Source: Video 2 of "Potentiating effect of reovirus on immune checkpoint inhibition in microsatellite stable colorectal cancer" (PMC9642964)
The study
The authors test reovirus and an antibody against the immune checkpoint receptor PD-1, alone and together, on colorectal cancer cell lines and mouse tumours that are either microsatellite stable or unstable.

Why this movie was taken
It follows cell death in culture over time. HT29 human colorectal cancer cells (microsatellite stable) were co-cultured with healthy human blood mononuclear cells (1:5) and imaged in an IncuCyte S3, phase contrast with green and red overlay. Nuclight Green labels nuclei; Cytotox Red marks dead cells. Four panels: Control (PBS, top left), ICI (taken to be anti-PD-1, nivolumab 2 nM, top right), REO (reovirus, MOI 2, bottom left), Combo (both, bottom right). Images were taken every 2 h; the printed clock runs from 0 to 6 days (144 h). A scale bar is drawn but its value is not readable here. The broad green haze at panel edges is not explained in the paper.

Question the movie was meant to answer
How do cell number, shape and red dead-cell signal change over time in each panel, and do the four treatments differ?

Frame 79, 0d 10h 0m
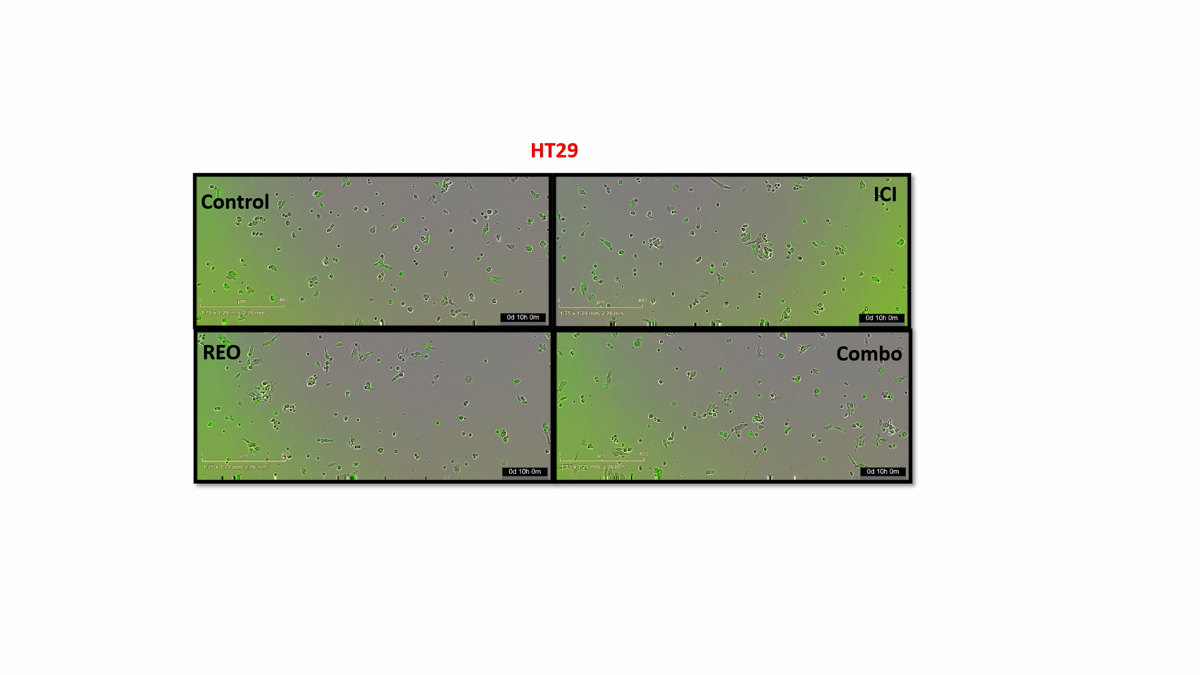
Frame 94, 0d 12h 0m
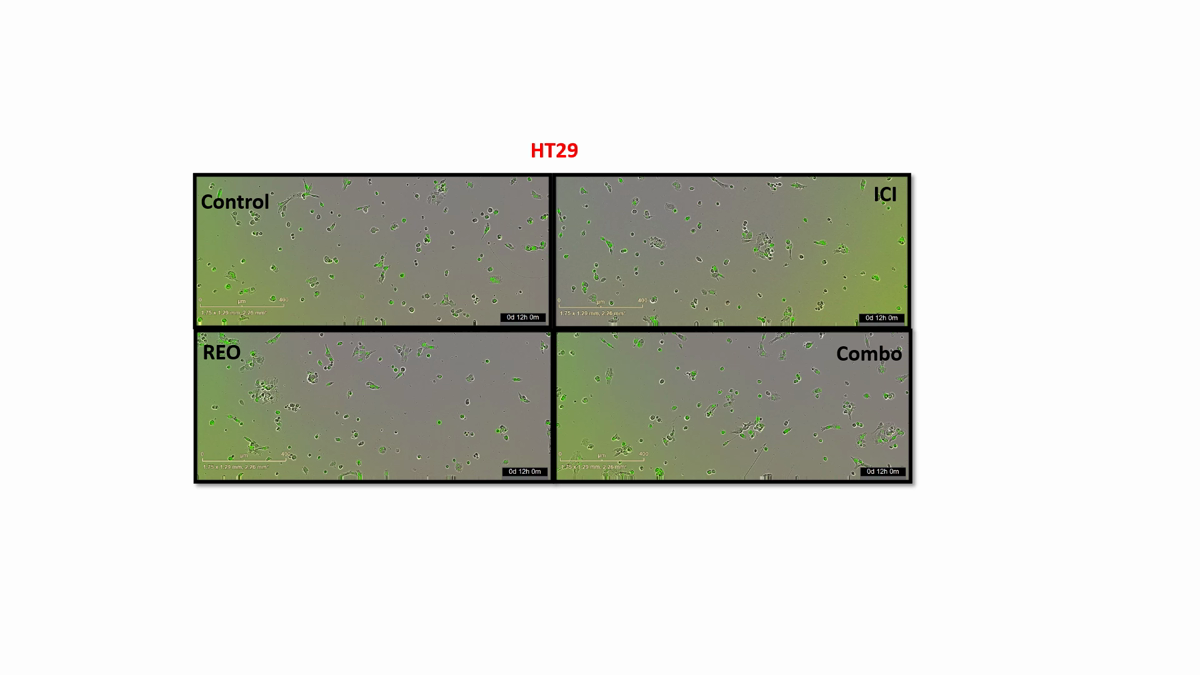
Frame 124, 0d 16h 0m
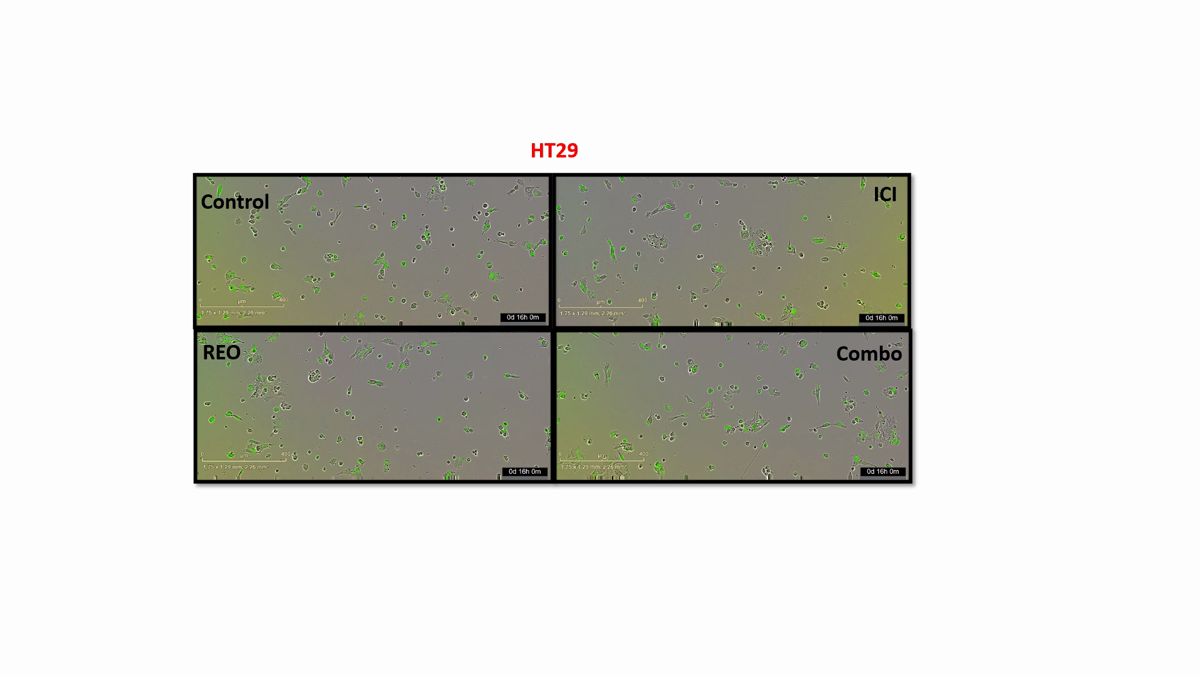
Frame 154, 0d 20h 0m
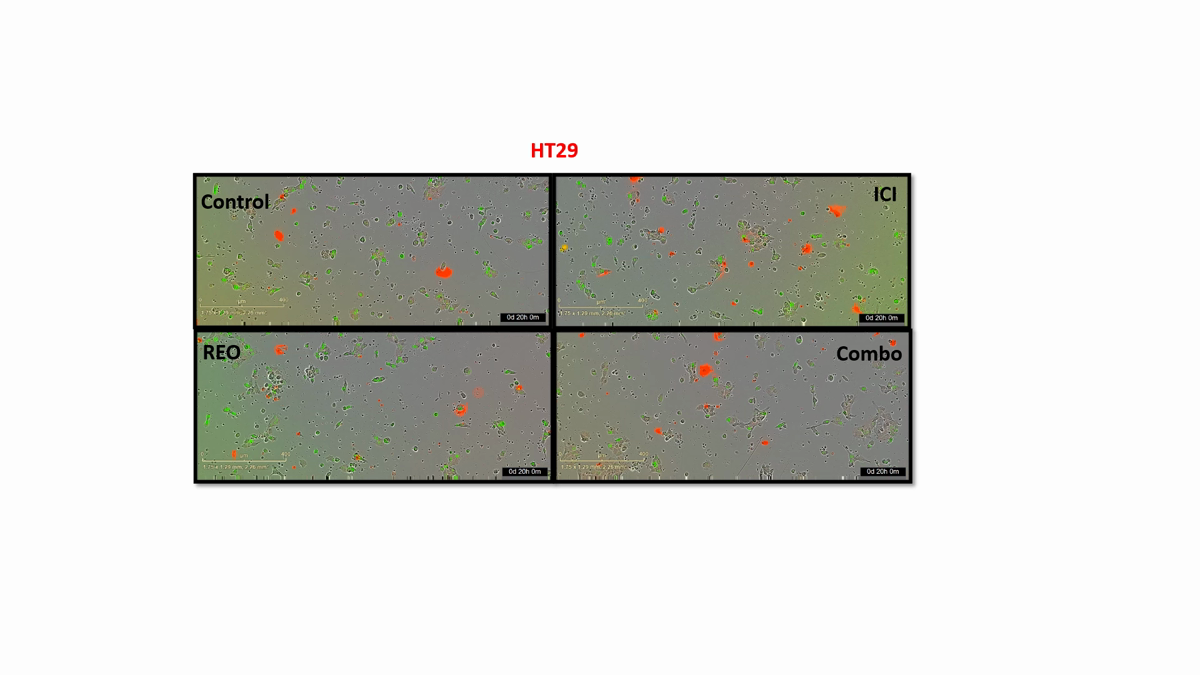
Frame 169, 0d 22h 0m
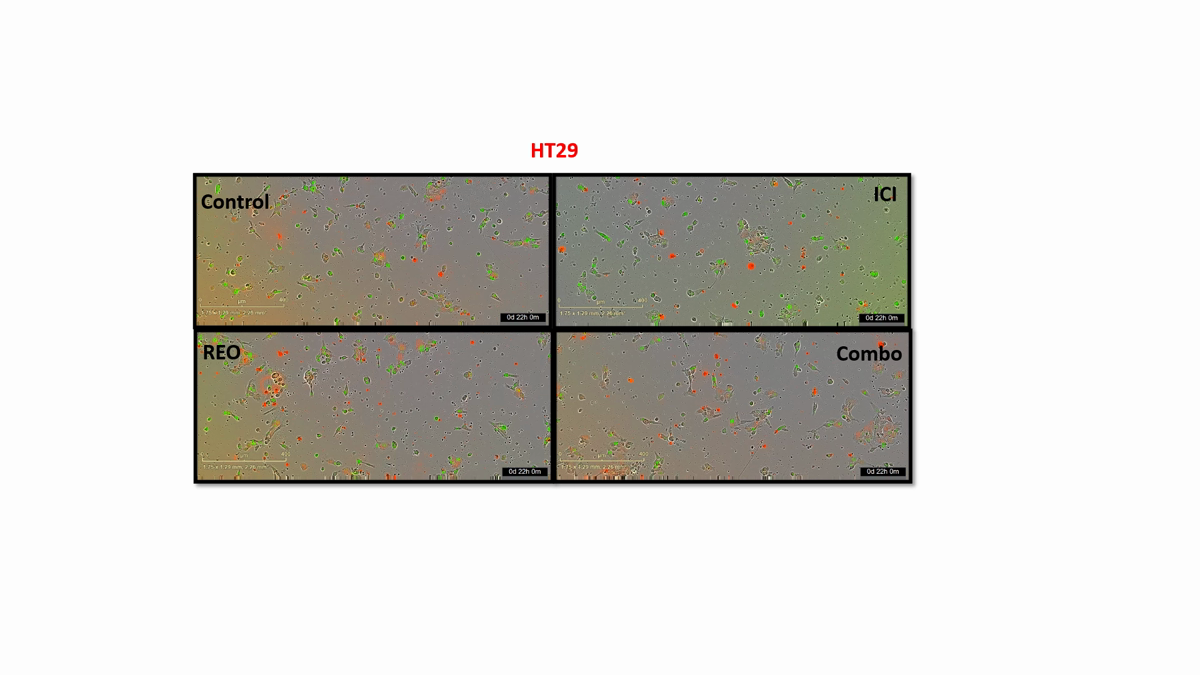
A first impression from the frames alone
Clumps present before the probable treatment time predict where death later accumulates. Seen: the groups that later carry the broadest Cytotox are already recognisable as clumps by about 8-16 h, before the mononuclear cells and dye appear at about 20 h. These are the ICI clump, the REO rounded clump and Combo's large edge groups. Combo has several of these groups in its field, and the other panels look sparser. Inference: local crowding or damage at seeding could determine where dead material collects, so Combo's larger marked area at 144 h may partly reflect what was seeded in this field. The notes mention trapping in clumps but never test the treatment difference against starting clump content.

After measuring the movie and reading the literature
Some starting clumps mark where dead-cell stain collects
In this one movie of colon cancer cells, 16 of 26 large cell patches present before the death dye appeared ended redder than their surroundings, against 23 of 154 small patches, but several named clumps stayed unstained and the link did not hold in one of four panels or consistently in the second movie.

The decisive test, replicate wells with starting clumps and treatment both measured, cannot be run here: each treatment is one cropped field. What follows is within-field evidence.

HT29 cells settle as singles and as groups. No local red is present through 18 h; it appears at 20 h, so the earlier frames give a 'before' map. At 16 h there are 26 large groups. Sixteen end redder than their panel's mean, against 23 of 154 small groups. Red per area is five to seven times higher on large than small groups in each panel. Starting density correlates with final red at about 0.3, although REO and Combo miss significance at the finest scale. Pre-dye residual does not correlate, so fixed haze is excluded.

It is not a rule. Control's largest group ends 0.3% red, and ICI's effect comes from one clump. REO's tight round clump disperses, and its start position is unstained. Of 20 clumps counted at 0 h, 9 have above-average red at that place.

More cells giving more red is enough to account for this. Red per seeded cell does not rise reliably with group size, so crowding as a killer is not supported. Death in place, trapping and staining of residue remain untested.

In HT29 the red map is nearly fixed from 54 to 144 h (r 0.73-0.79), while green nuclei rearrange. A ring seen on the substrate by a REO clump illustrates this, but most final red lies on cell texture, and LIM2405 shows no such persistence.

Does this explain Combo? Evidence divides. Rates from the other panels predict 4.7% red, against 8.3% seen. Yet with the two regions holding Combo's edge groups masked, Combo (4.25%) matches Control and ICI and is below REO. That mask is post hoc. Combo also ends with the most textured area, which fits poorly with fewer surviving cells.

LIM2405 does not repeat the clump effect: 7 of 17 large groups, none of five in Combo. Its panels instead start with very unequal cell numbers, and the two dense ones end reddest; anti-PD-1 is confounded with density.

The paper normalises to total cells and t=0; Figure 3, Supplementary Figure 4 and the supplement text show no clump or field-level data. Seeding number as a confounder is known (PMC8657538). What remains new is a modest within-field link in one movie.

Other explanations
(1) Crowding or seeding damage kills clumped cells. For: Control >=6 groups 15.4 red px per seeded cell v 7.5 for 1-2 cell groups, from 3 groups. Against: ICI 9.9 v 12.2, REO 10.4 v 14.3, Combo 17.7 v 23.8. Likelihood 0.1.

(2) Treatment causes Combo's excess. For: higher red than the others in most zones and on large 16 h groups. Against: one field, excess confined to two regions, and Combo ends with the most textured area (0.53 v 0.35-0.39) and most dark specks (939 v 621-653) at 144 h, not fewer. About 0.35.

(3) Field or later cell-load difference, not treatment. For: points above; LIM2405 panels start with about 70, 250, 105, 270 cells and also differ in load at 22 h (texture 0.30, 0.89, 0.32, 0.78), with final red 0.31, 7.15, 0.98, 7.12%. There anti-PD-1 is confounded with density. About 0.45.

(4) Haze or display scaling. Against: pre-dye null, same panel order at three thresholds. 0.05 for position; areas are less safe, since LIM2405 red collapses in ICI and Combo between 44 and 54 h.

(5) Red is mononuclear cells or debris. Specks about double as dye appears. Not excluded; compatible with the best explanation.

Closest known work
Nearest opened: PMC8657538. Seeding number changes MTT readout nonlinearly and is an overlooked confounder. Same: starting cell number affects a death/viability readout. Differs: bulk assay, no position. 
PMC6482146 (opened): impermeant dye stains extracellular nucleic acid around living adherent bacteria. Relevant only to the untested idea that red is residue. 
PMC9647090 (opened with narrow search terms, only references matched; abstract): adhesion affects immune killing in microwells. 
PMC5562680 (abstract only): NK killing differs with microwell size at equal density. PMC2223929 and PMC12388702 (abstracts only): density and death or seeding optimisation. 
Left as new: only the within-field link, in one movie, between pre-dye groups and later Cytotox position.

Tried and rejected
Registration was unreliable in Control and Combo (false jumps to about 100 px), so tolerant smoothing and radii were used. The first detector undercounted clumps; packed clumps are still undercounted. The rank match of clump content with final red over four panels was rejected: it changes with settings and n = 4. The statement that red is cell-free residue was narrowed: 68-85% of final red pixels lie on phase texture, which covers 33-51% of the field; flat red beside cells is seen in places. A general claim of persistent deposits was rejected because LIM2405 fails it. Labels, clock, scale-bar band and streaked bottom rows were masked.

